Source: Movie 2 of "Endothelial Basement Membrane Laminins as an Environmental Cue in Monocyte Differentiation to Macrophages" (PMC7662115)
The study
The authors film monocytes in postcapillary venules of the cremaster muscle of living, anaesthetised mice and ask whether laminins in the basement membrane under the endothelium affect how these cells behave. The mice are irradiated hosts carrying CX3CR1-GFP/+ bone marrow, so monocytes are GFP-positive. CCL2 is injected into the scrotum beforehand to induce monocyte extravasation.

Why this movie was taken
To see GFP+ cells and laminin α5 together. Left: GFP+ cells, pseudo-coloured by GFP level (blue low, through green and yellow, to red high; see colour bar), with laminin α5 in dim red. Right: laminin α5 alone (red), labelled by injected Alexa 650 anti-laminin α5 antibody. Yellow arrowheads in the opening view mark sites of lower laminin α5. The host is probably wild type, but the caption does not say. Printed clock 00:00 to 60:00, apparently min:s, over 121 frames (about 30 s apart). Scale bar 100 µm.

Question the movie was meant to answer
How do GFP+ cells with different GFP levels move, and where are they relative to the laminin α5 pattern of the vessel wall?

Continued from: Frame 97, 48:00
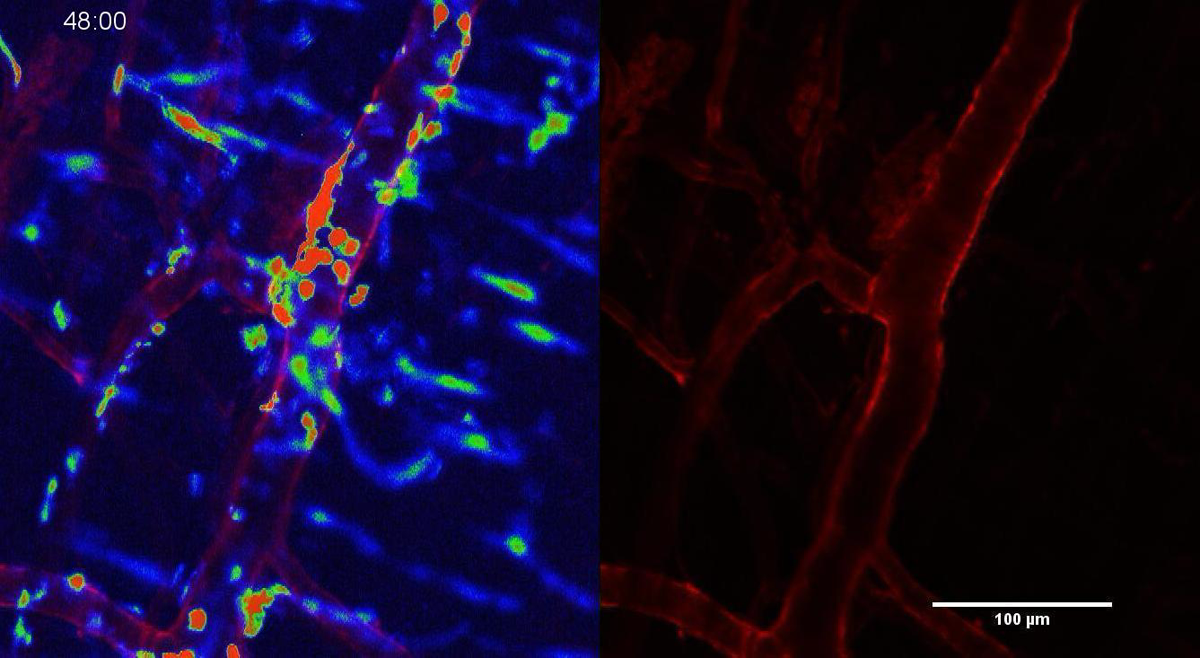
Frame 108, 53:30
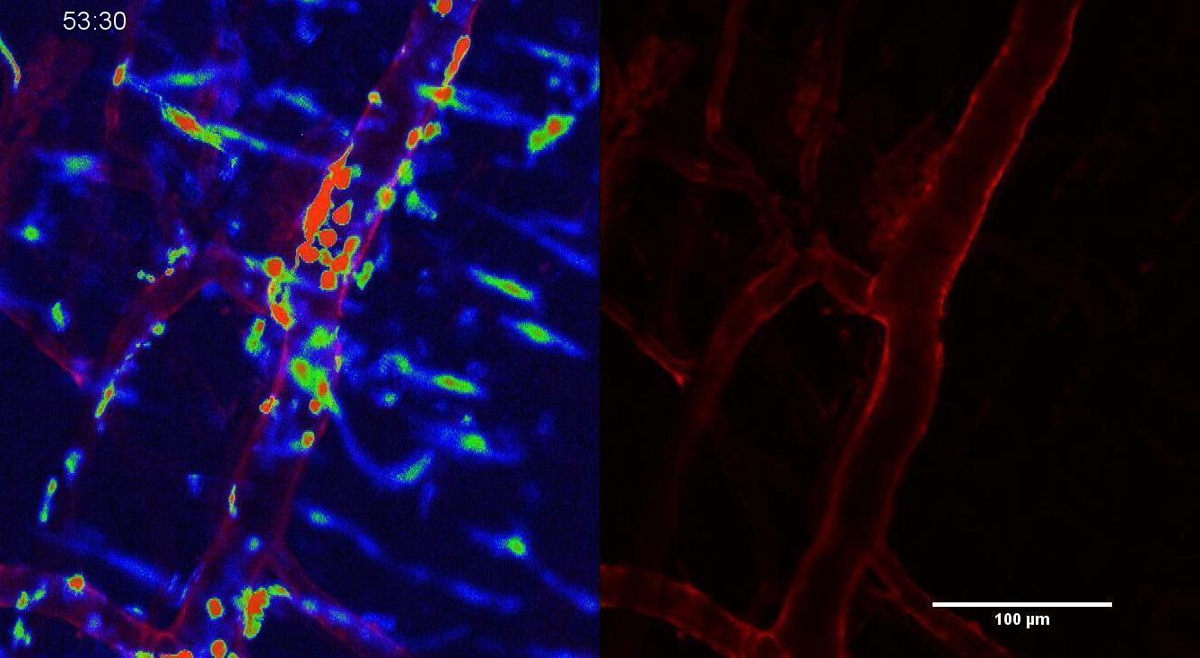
The cell that emerged opposite the side branch stays motile along the outer wall of the venule. It moves about 11 µm in the shared direction, roughly 2 µm/min, while falling from high to lower GFP, as expected if it flattens or goes deeper. So a GFP-lower look outside need not mean a different cell type.

On the side-branch side, at the place below the bend where a cell passed earlier, a small GFP-high body rounds up just outside the α5 line between 49:00 and 52:00. A thin link joins it to a lower-GFP spot on the luminal side, then it stretches back along the line. It may be another cell lodged in the wall. In the lower venule, a spindle about 15 µm long comes to lie along the α5 line, perhaps a flattened cell at or beneath the endothelium.

Below the bend, the touching opposite-wall pair parts by 49:00. The leader advances about 12 µm by 51:00, over a lower-GFP cell, then stalls, while its partner holds firm. Near the side branch, a separate cell joins the cluster by 50:00 and its members round apart again by 52:30. A GFP-high cell in the lower venule at 50:00 is no longer resolved by 51:30, probably a brief capture.

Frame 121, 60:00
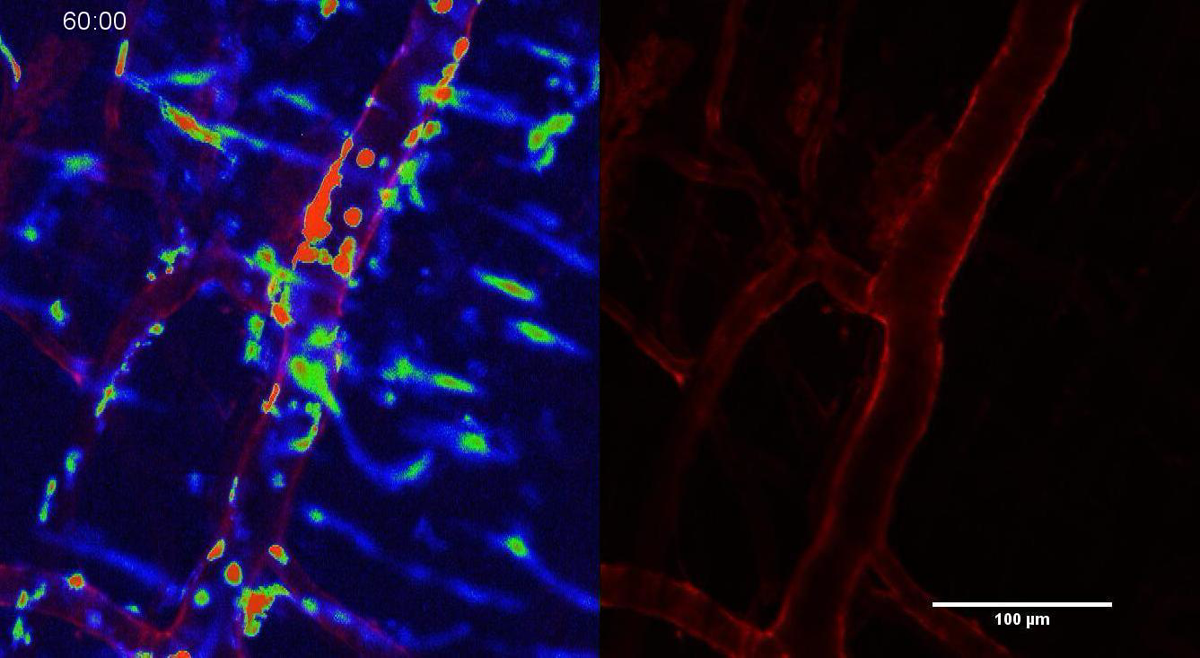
The GFP-high cluster beside the side branch loosens because cells crawl out of it. Two rounded cells move up beside the long mass in file, the leader about 30 µm and the follower about 16 µm in the interval (roughly 5 and 2-3 µm/min), while remaining members press together or merge in projection. A GFP-high body below the cluster at 58:00 is gone by 59:00, as a brief capture would look. New cells attach near the lower junction: one appears by 55:30, reads GFP-high by 57:00 and stays put, fitting firm arrest, and two more lie nearby at 60:00.

Below the bend, two compact GFP-high cells at the opposite wall fade and become a curved, lower-GFP shape about 25 µm long. Flattening, changing depth or contact would explain this. The cell that emerged opposite the side branch creeps about 7-10 µm farther by 58:00, then stalls and dims. On the side-branch side, the small GFP-high body in the wall ends stretched along the α5 line, neither clearly in nor out.

The α5 pattern is kept through the hour, though its signal has faded evenly by about a fifth, probably by bleaching. Crawling was mainly among venular GFP-high cells, while most extravascular GFP-lower cells stayed put. One apparent exit used an α5-weak stretch; a general preference remains undemonstrated.

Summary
CCL2 probably helped arm a cremaster postcapillary venule to capture circulating monocytes, which adhered, crawled and, in a few cases, appeared to pass through the wall. Recruitment was already under way at 00:00. Compact GFP-high cells crawled in stops and starts, typically 3-6 µm/min and mostly away from the lower junction, beside neighbours that stayed anchored. Cells appeared and vanished (06:00, 15:30, 30:00), so adhesion was probably often brief. Jumps of about 20 µm in 30 s (12:00, 34:00) suggest slipping and recapture under flow, although cell identity is uncertain. Three GFP-high cells apparently went outward past the laminin α5 line: one below the bend, already astride it at 00:00 and outside by 13:30; one opposite the side branch at 20:00-22:00, which then faded; and one close by, which thinned to a thread by 41:00 and re-expanded outside by 45:00. Below the bend, GFP-high cells emptied out by about 22:00, returned at 37:00-43:00 and were few again at 60:00. Large GFP-high masses persisted near the side branch and lower junction, and most elongated, GFP-lower extravascular cells stayed put. The α5 pattern held while its signal faded by about a fifth, probably by bleaching.

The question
Partly answered. Compact GFP-high cells in or against the α5-outlined venule did most of the crawling, and the cells that apparently exited were GFP-high, whereas most GFP-lower cells lay outside, elongated and stationary. GFP level did not predict motility within the venule: many GFP-high cells stayed fixed (08:30), and a lower-GFP cell moved fastest at 28:00. Focus and depth changed apparent GFP (04:00-04:30, 36:00-37:00), and emigrated cells dimmed outside, so these levels cannot securely separate monocyte subsets. On α5, the clearest exit (37:00-45:00) used the weak stretch at the upper arrowhead, where the line is about half as bright as on either side. The one at 20:00-22:00 was within about 15 µm of that arrowhead, and the first about 20 µm from the middle one, both where projected α5 still read strong. This supports exit at or near weak wall, but three cells do not prove a preference, and long α5-weak stretches lower down showed no clear exit. Projection leaves perivascular cells sliding around the vessel as an alternative.

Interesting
1. One place below the bend was used repeatedly: a cell passed by 13:30, a second formed a neck across the α5 line there (17:30-22:30) without a visible gain outside, and a small body lodged in the wall from 33:00 to 60:00. It may be a portal with a gap too small to see, or the first cell may have left a track. Confidence is moderate. Fast z-stacks with laminin α5, junction and pericyte labels would show whether a gap exists before the first cell arrives.

2. Crawlers largely share one direction, yet one cell reversed (19:30) and another crossed the venule (48:00), and a long-touching pair vanished by 44:30. Flow may bias crawling while local endothelial cues redirect it. Direction is clear; cause is a guess. Tracer beads would show flow direction, and changing flow or blocking LFA-1 or Mac-1 would test dependence.

3. The GFP-high mass along the wall above the side branch, and another at the lower junction by the lowest arrowhead, lasted all hour despite turnover around them. They could be perivascular macrophages, or monocytes held at specialised wall. Persistence is certain, identity is not. Luminal antibody labelling, macrophage markers and three-dimensional endothelial and laminin imaging could locate and identify them.

